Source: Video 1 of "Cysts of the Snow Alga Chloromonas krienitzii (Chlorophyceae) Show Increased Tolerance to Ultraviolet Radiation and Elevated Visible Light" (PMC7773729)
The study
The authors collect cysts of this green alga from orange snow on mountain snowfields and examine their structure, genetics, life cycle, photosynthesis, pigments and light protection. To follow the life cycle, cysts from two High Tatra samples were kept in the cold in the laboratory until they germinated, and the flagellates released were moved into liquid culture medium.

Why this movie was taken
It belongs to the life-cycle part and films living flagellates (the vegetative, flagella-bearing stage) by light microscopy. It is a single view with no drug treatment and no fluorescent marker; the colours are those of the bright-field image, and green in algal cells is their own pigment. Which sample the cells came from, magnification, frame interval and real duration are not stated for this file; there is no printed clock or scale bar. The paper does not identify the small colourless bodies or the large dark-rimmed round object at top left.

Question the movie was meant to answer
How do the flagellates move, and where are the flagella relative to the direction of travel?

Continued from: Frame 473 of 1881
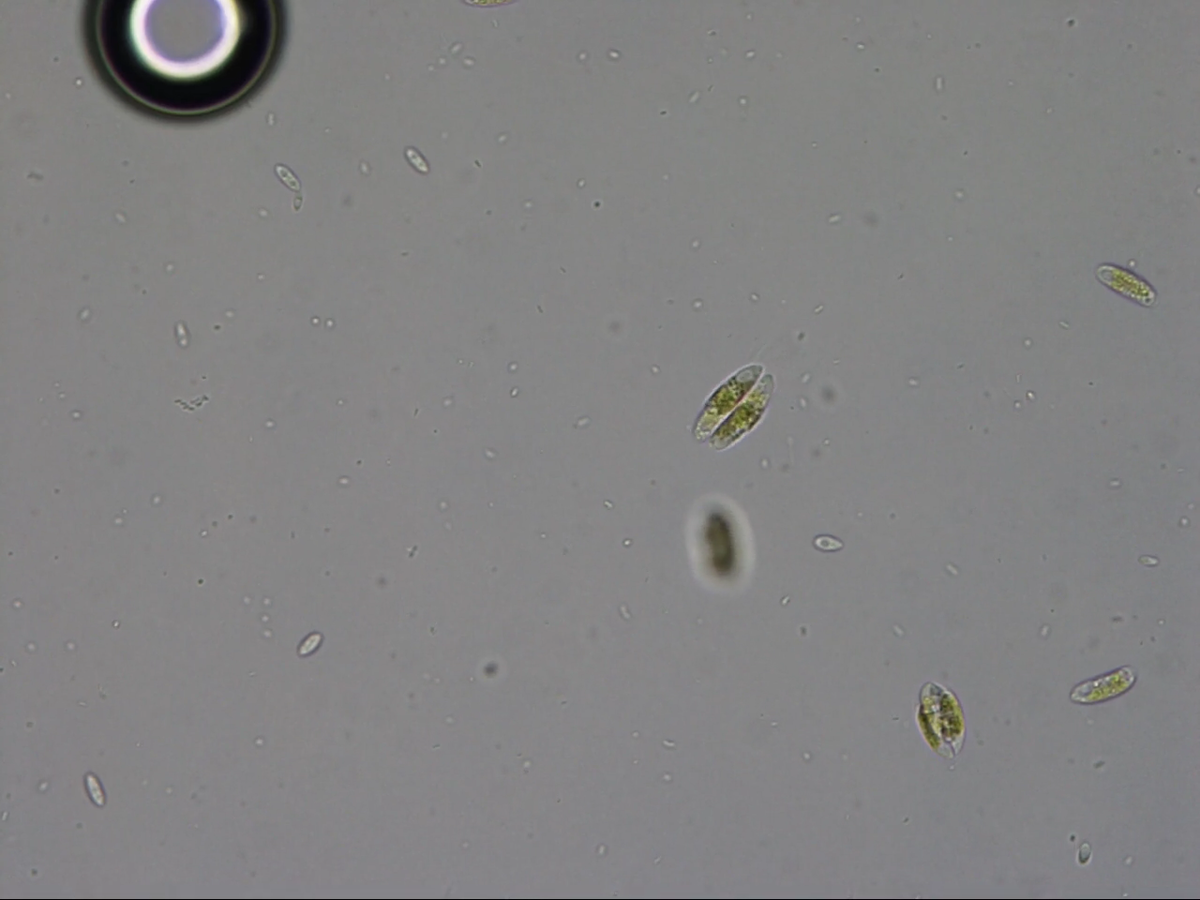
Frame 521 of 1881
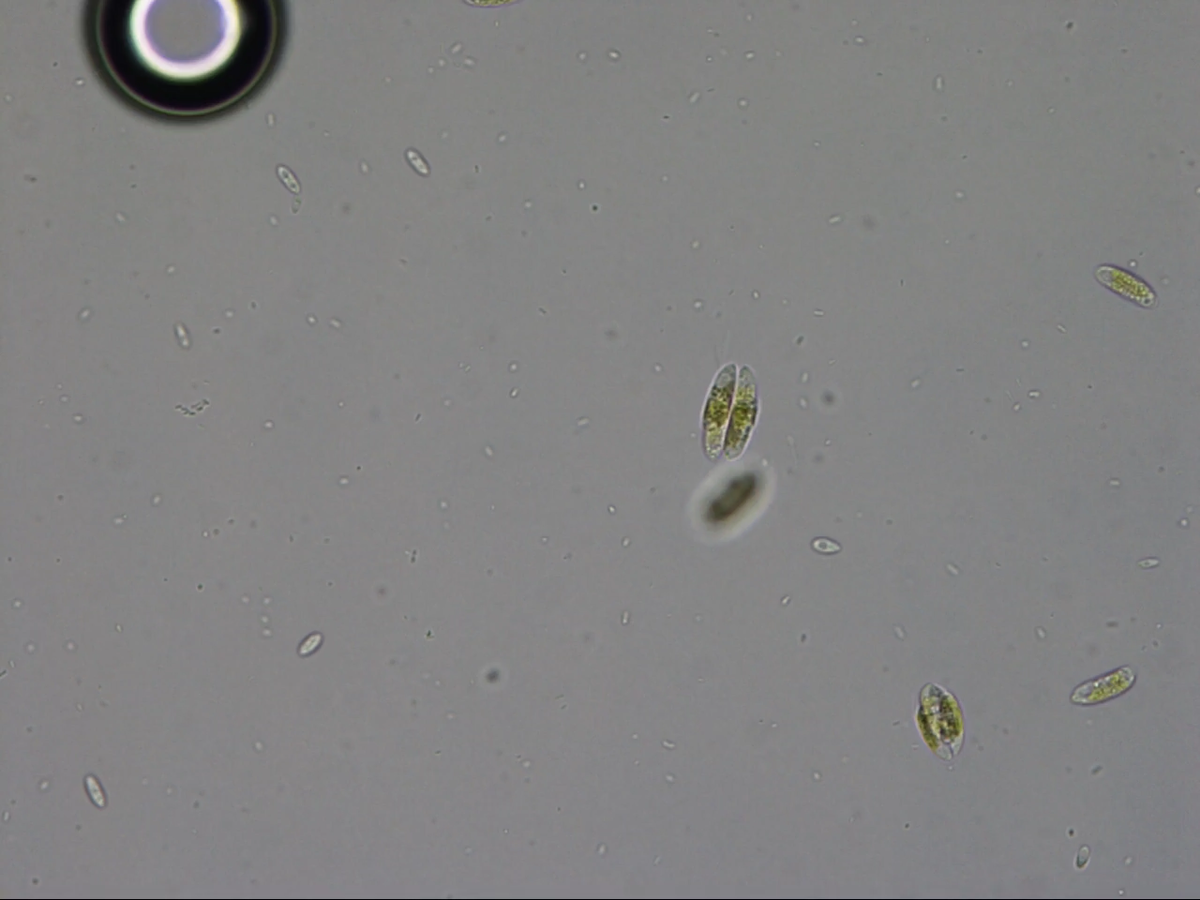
The blurred flagellate holds its tight turn. It swims about two-thirds of a body length at an even pace while its axis swings 50–60 degrees in the same sense, evenly over the interval. This is the tightest stretch of its path so far, which fits a strong, lasting imbalance between its flagella or steady drag from a nearby wall. Its front pointed toward the joined pair and now points past one end of the pair, so it curves away as it nears, again giving no sign of attraction. The pair's spin could drag the swimmer's near end round this way, but the swimmer turns about twice as far as the pair, so its own uneven beat probably dominates. It is still defocused, so the pole carrying the flagella stays unread.

The joined pair pivots about 30 degrees in its own sense, with faint threads again beyond the same end. A separate thread beside it does not turn with it, so it is not a flagellum driving this spin. The other algal cells stay put.

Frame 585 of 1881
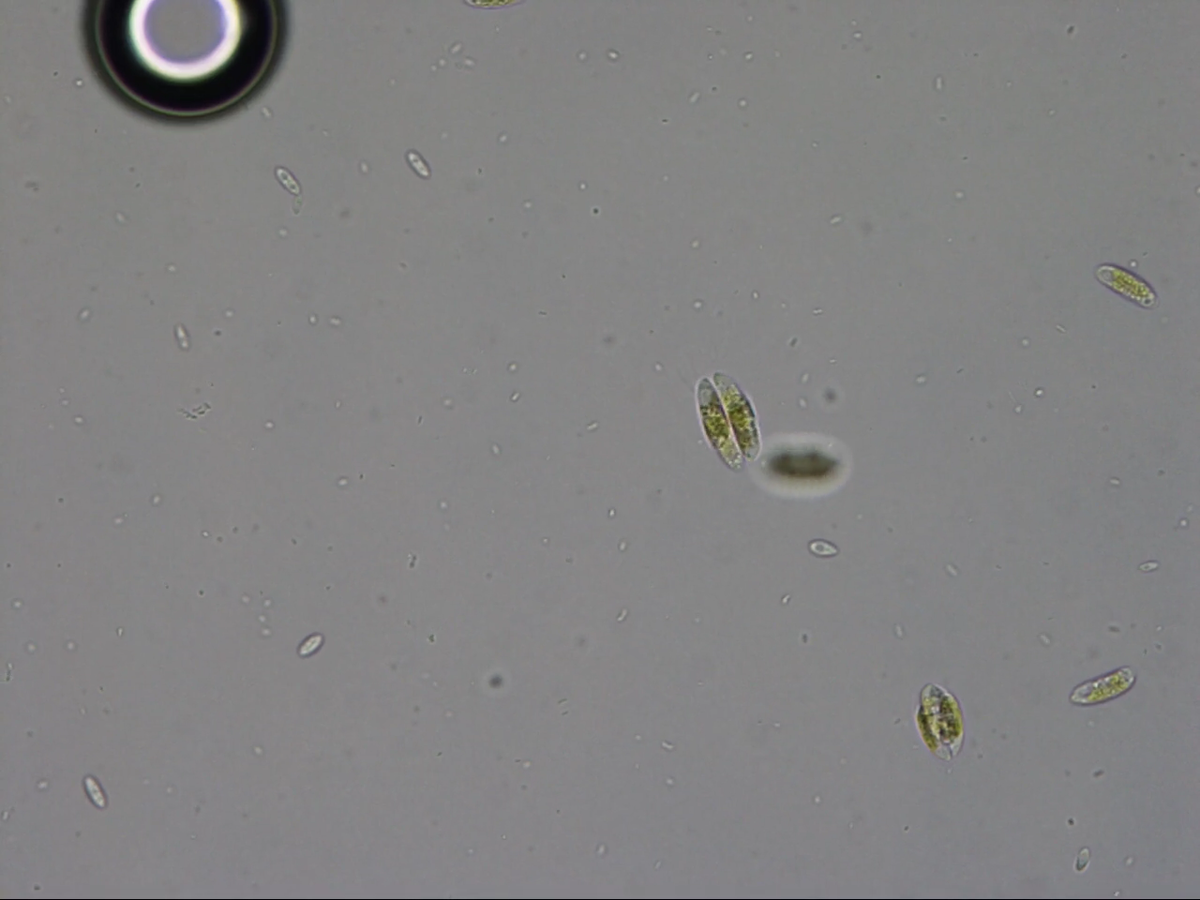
The blurred flagellate keeps circling in the same sense, which now adds up to roughly 250 degrees of turning since its hard steering began. It swims a little over one body length, skirts one end of the joined pair and heads away while its axis turns another 45–50 degrees. For each distance swum this is only about half the bend of the last interval, so the curve is loosening. Such a long one-sided path still points to a persistent thrust imbalance with little rolling, or to a nearby surface. The close pass leads to no attachment, so there is again no sign of attraction, though the two probably lie at different depths.

The pair pivots about 30 degrees in its own sense. Faint threads stay beyond the same end as it turns, supporting flagella there.

Both movers make a short step and then a long one together at the end, which reflects uneven recording rather than a change in beat. The swimmer's leading pole remains unreadable, and the other algal cells stay put.

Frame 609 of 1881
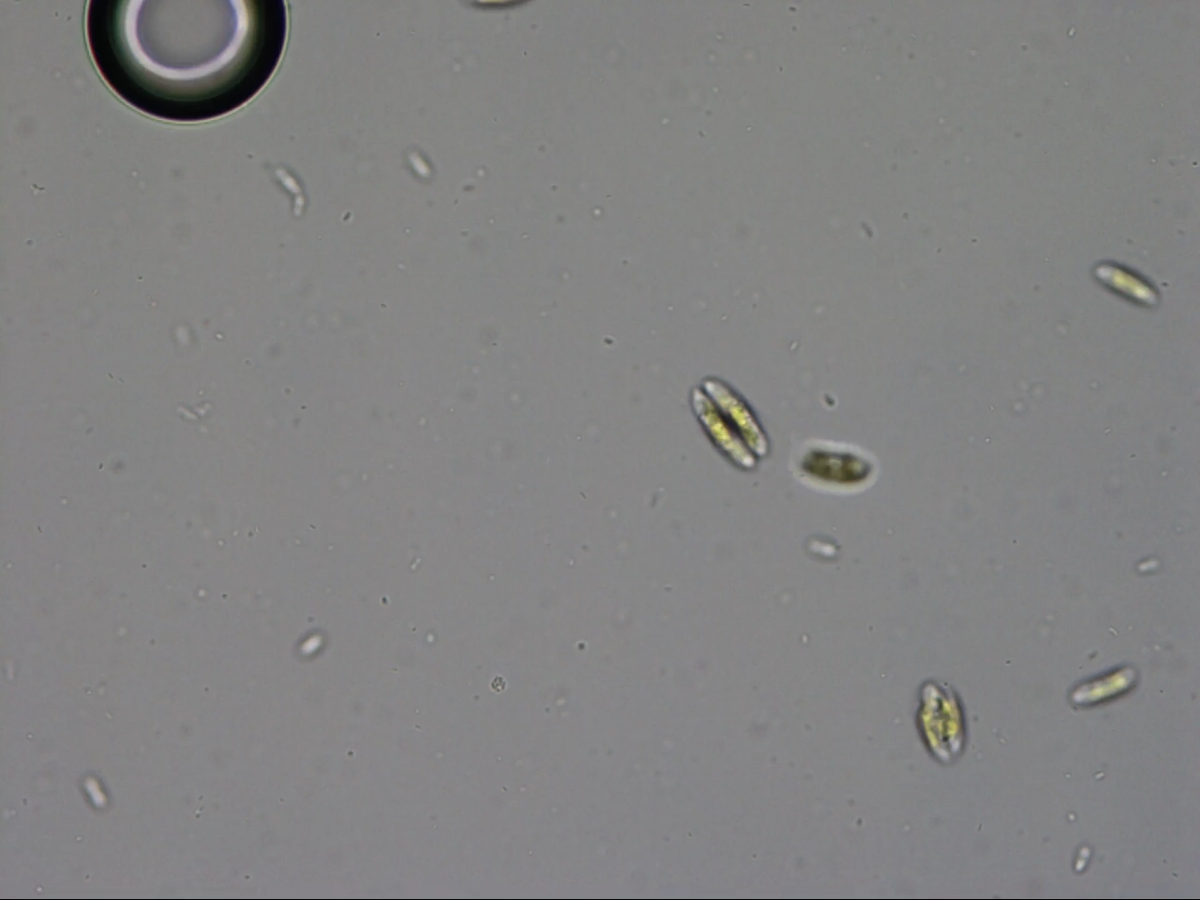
The swimmer proves to be a green flagellate like the others, travelling at a different depth from the joined pair. The focal plane was moved, so its chloroplast becomes recognisable, with paler inclusions, while the pair, single cells, packed group and larger colourless bodies all blur together. These probably rest on or near one glass surface, which fits the pair's almost fixed centre. The swimmer cleared the pair at another level, so the close pass was not contact. A surface could still steer it, but not the one the pair lies near.

The swimmer advances nearly half a body length away from the pair and turns only about 10 degrees, in its usual sense. The pair pivots roughly 15–20 degrees the opposite way, so its torque persists. The dark seam now between its cells is a focus effect, not separation. The swimmer's flagella are still not resolved, so its leading pole remains unidentified.

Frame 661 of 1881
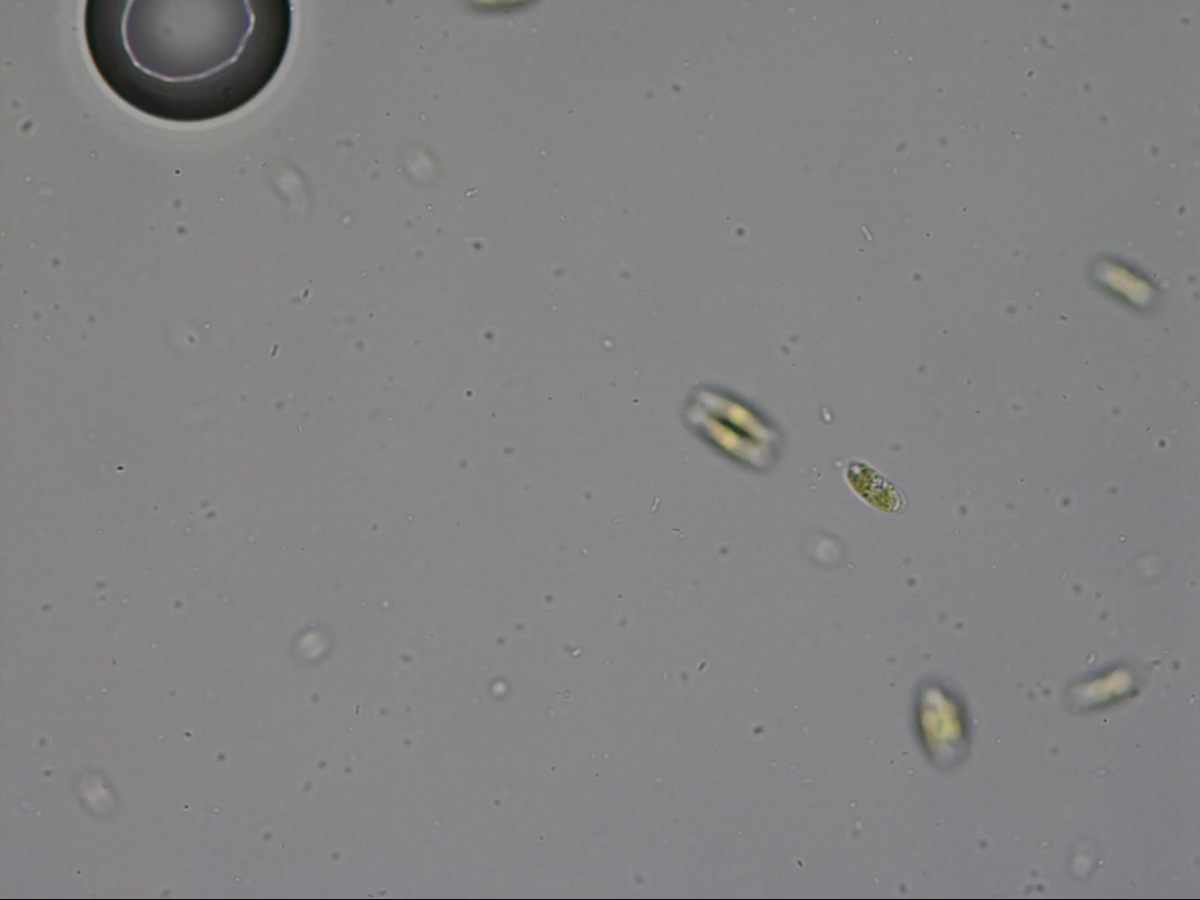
The swimmer keeps curving: its axis swings about 35 degrees in the usual sense while it advances roughly three-quarters of a body length along its path. Thrust and the sideways bias both persist, whether from unequal flagella or a nearby surface.

With focus now on this cell, its grainy chloroplast fills most of an oval body, with small pale inclusions that may be vacuoles or storage granules. A clear, chloroplast-free cap sits at the leading end. That does not make it the anterior: in the related *C. hindakii* the chloroplast stops short of the rounded posterior end (PMC6843554), so the cell could equally be travelling tail-first. No flagella are resolved yet, so the swimming direction stays open. The pair looks pale at both ends, though blurred, so a pale end cannot fix its anterior either.

The pair pivots about 15 degrees in its own sense with its centre shifting only slightly, so its torque continues. The other algal cells stay put.

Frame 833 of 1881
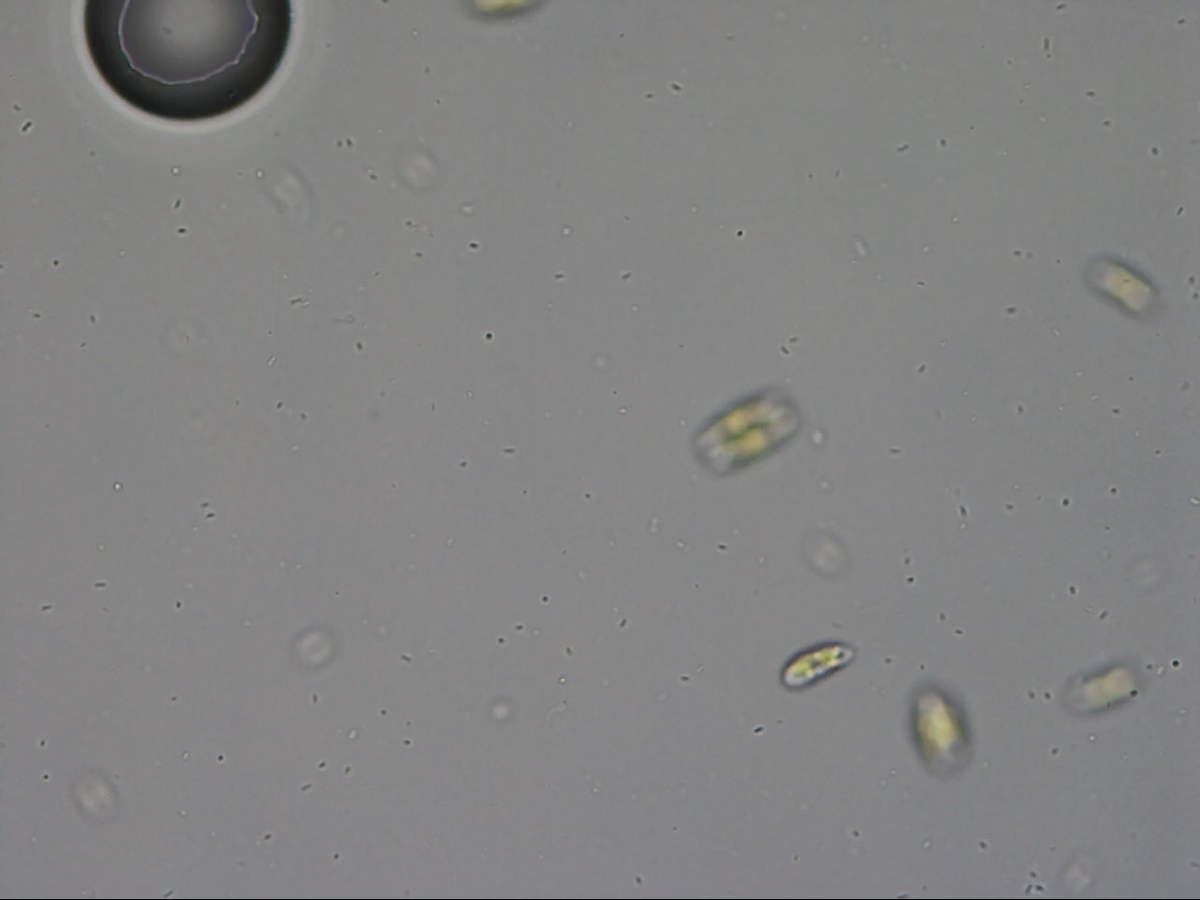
The swimming flagellate travels with its flagella behind, the first direct clue to the movie's question. Early in the interval fine threads leave its narrower trailing pole, two of them diverging at one moment, and a thread is there again near the end, after the cell has moved on about three body lengths. Debris would have been left behind, so these are very probably its flagella; none appears at the rounded, clear-capped leading end. The usual breaststroke, with flagella pulling in front, is therefore not what this cell is doing.

The cell covers about three and a half body lengths along its curve and turns about 110 degrees in its usual sense, so its total turn exceeds a full circle. Nearly all of this comes before the last body length, which is almost straight. Many small rods, probably bacteria, are sharp at the same focus and hardly shift, as if settled on glass. Drag beside a wall could suppress rolling and let a modest imbalance bend the path. The cell's changing width follows refocusing, so it is not evidence of rolling.

The joined pair pivots about 60 degrees in its own sense, so its torque persists. The other algal cells stay put.

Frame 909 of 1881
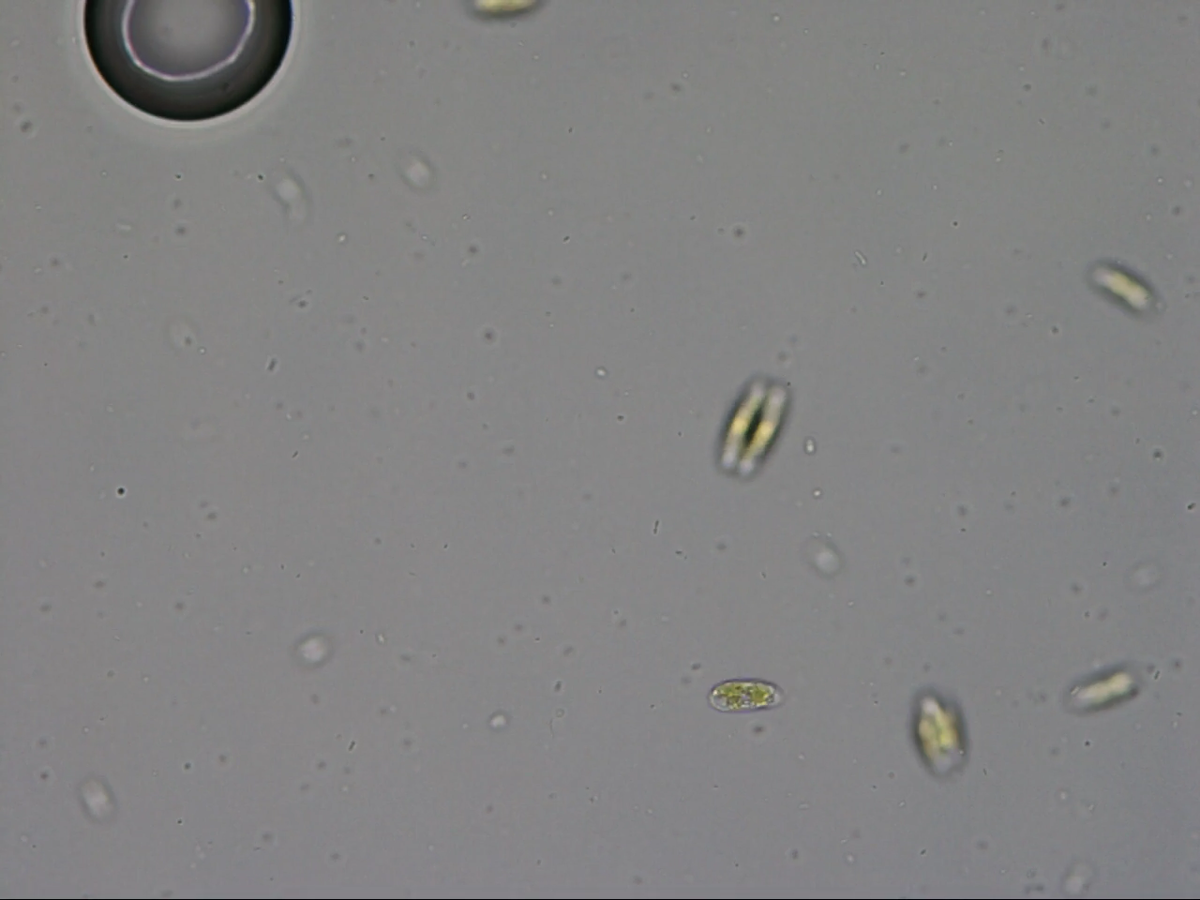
The swimming flagellate keeps moving with its flagella behind: a fine thread again leaves its narrower trailing pole while the broader end leads. It advances about one and a quarter body lengths. Its axis first tips slightly the other way, then swings about 40 degrees in its usual sense, so the imbalance in its thrust is probably not constant. Some rolling of a slightly bent cell could also give that early tilt.

The case for a nearby surface is now weaker. As focus shifts toward the joined pair, the bacteria-like rods blur while this cell stays sharp. It therefore swims at least slightly off the layer of rods, though wall drag could still reach it. The chloroplast looks granular and continuous, with some clear space at both poles, so the pigment alone does not show which end is anterior; the trailing thread is the better guide.

The joined pair pivots about 40 degrees in its own sense with its cells still firmly aligned, so torque persists. The other algal cells stay put.

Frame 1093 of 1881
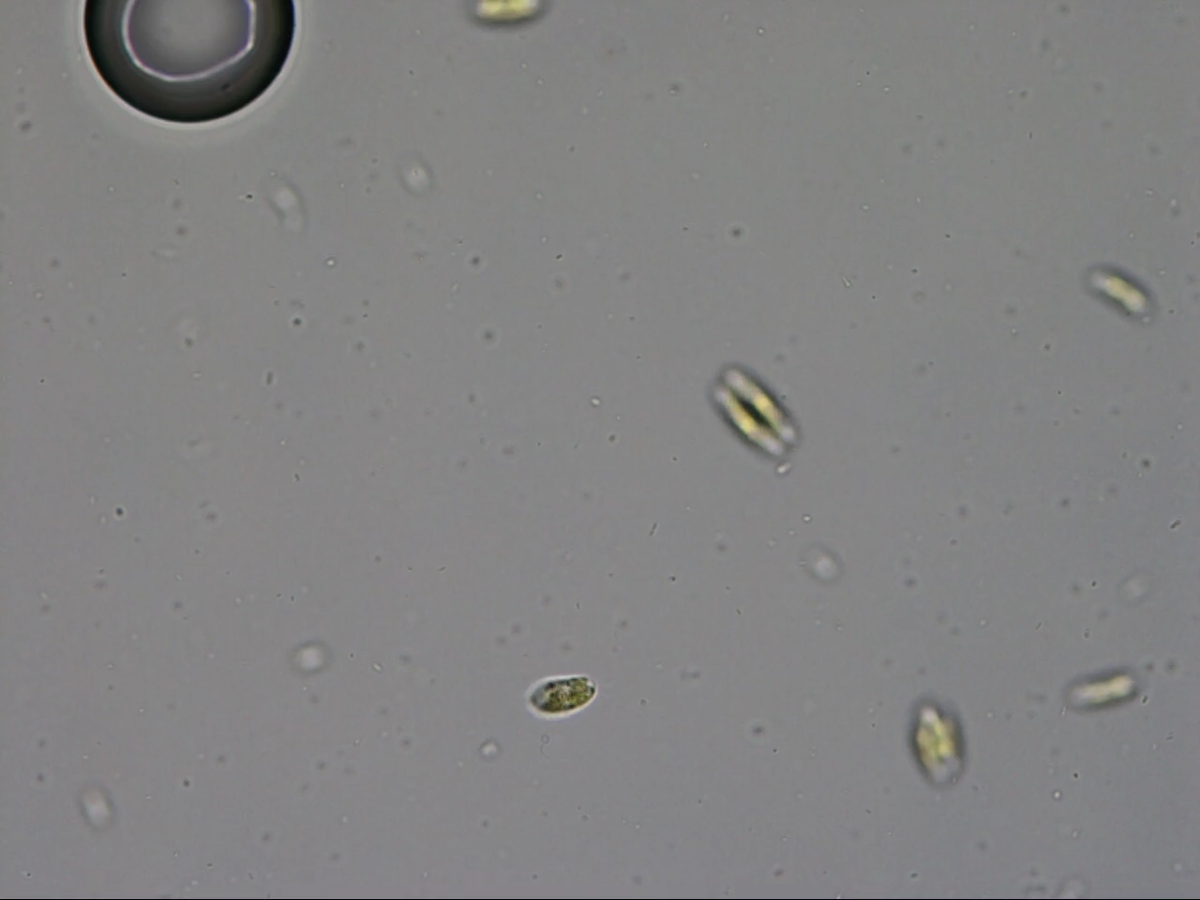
The swimming flagellate now shows two flagella trailing from one pole, so it is clearly travelling flagella-behind. As focus improves, two fine threads diverge from the tip of its narrower trailing end and stay attached while the cell moves on; one can be followed for about a body length. The clear-capped leading end shows none, which argues against anterior flagella swept back along the body. The flagella probably push. In *Chlamydomonas*, a symmetric, undulating waveform drives such reverse swimming, normally only briefly, for example after a light or mechanical shock (PMC11621555); this cell has kept the same end in front for many body lengths.

It advances nearly three body lengths, most of it almost straight. At the end it slows and its axis swings 30–35 degrees against its usual sense. This break in its one-sided circling implies changing flagellar thrust or release from a surface.

The pair pivots almost 70 degrees overall but stalls completely for a stretch early on while the swimmer keeps going, so the stall is real. It halts at nearly the same heading as in its first near-stall, one turn earlier, as if something fixed obstructs it there. The other algal cells stay put.

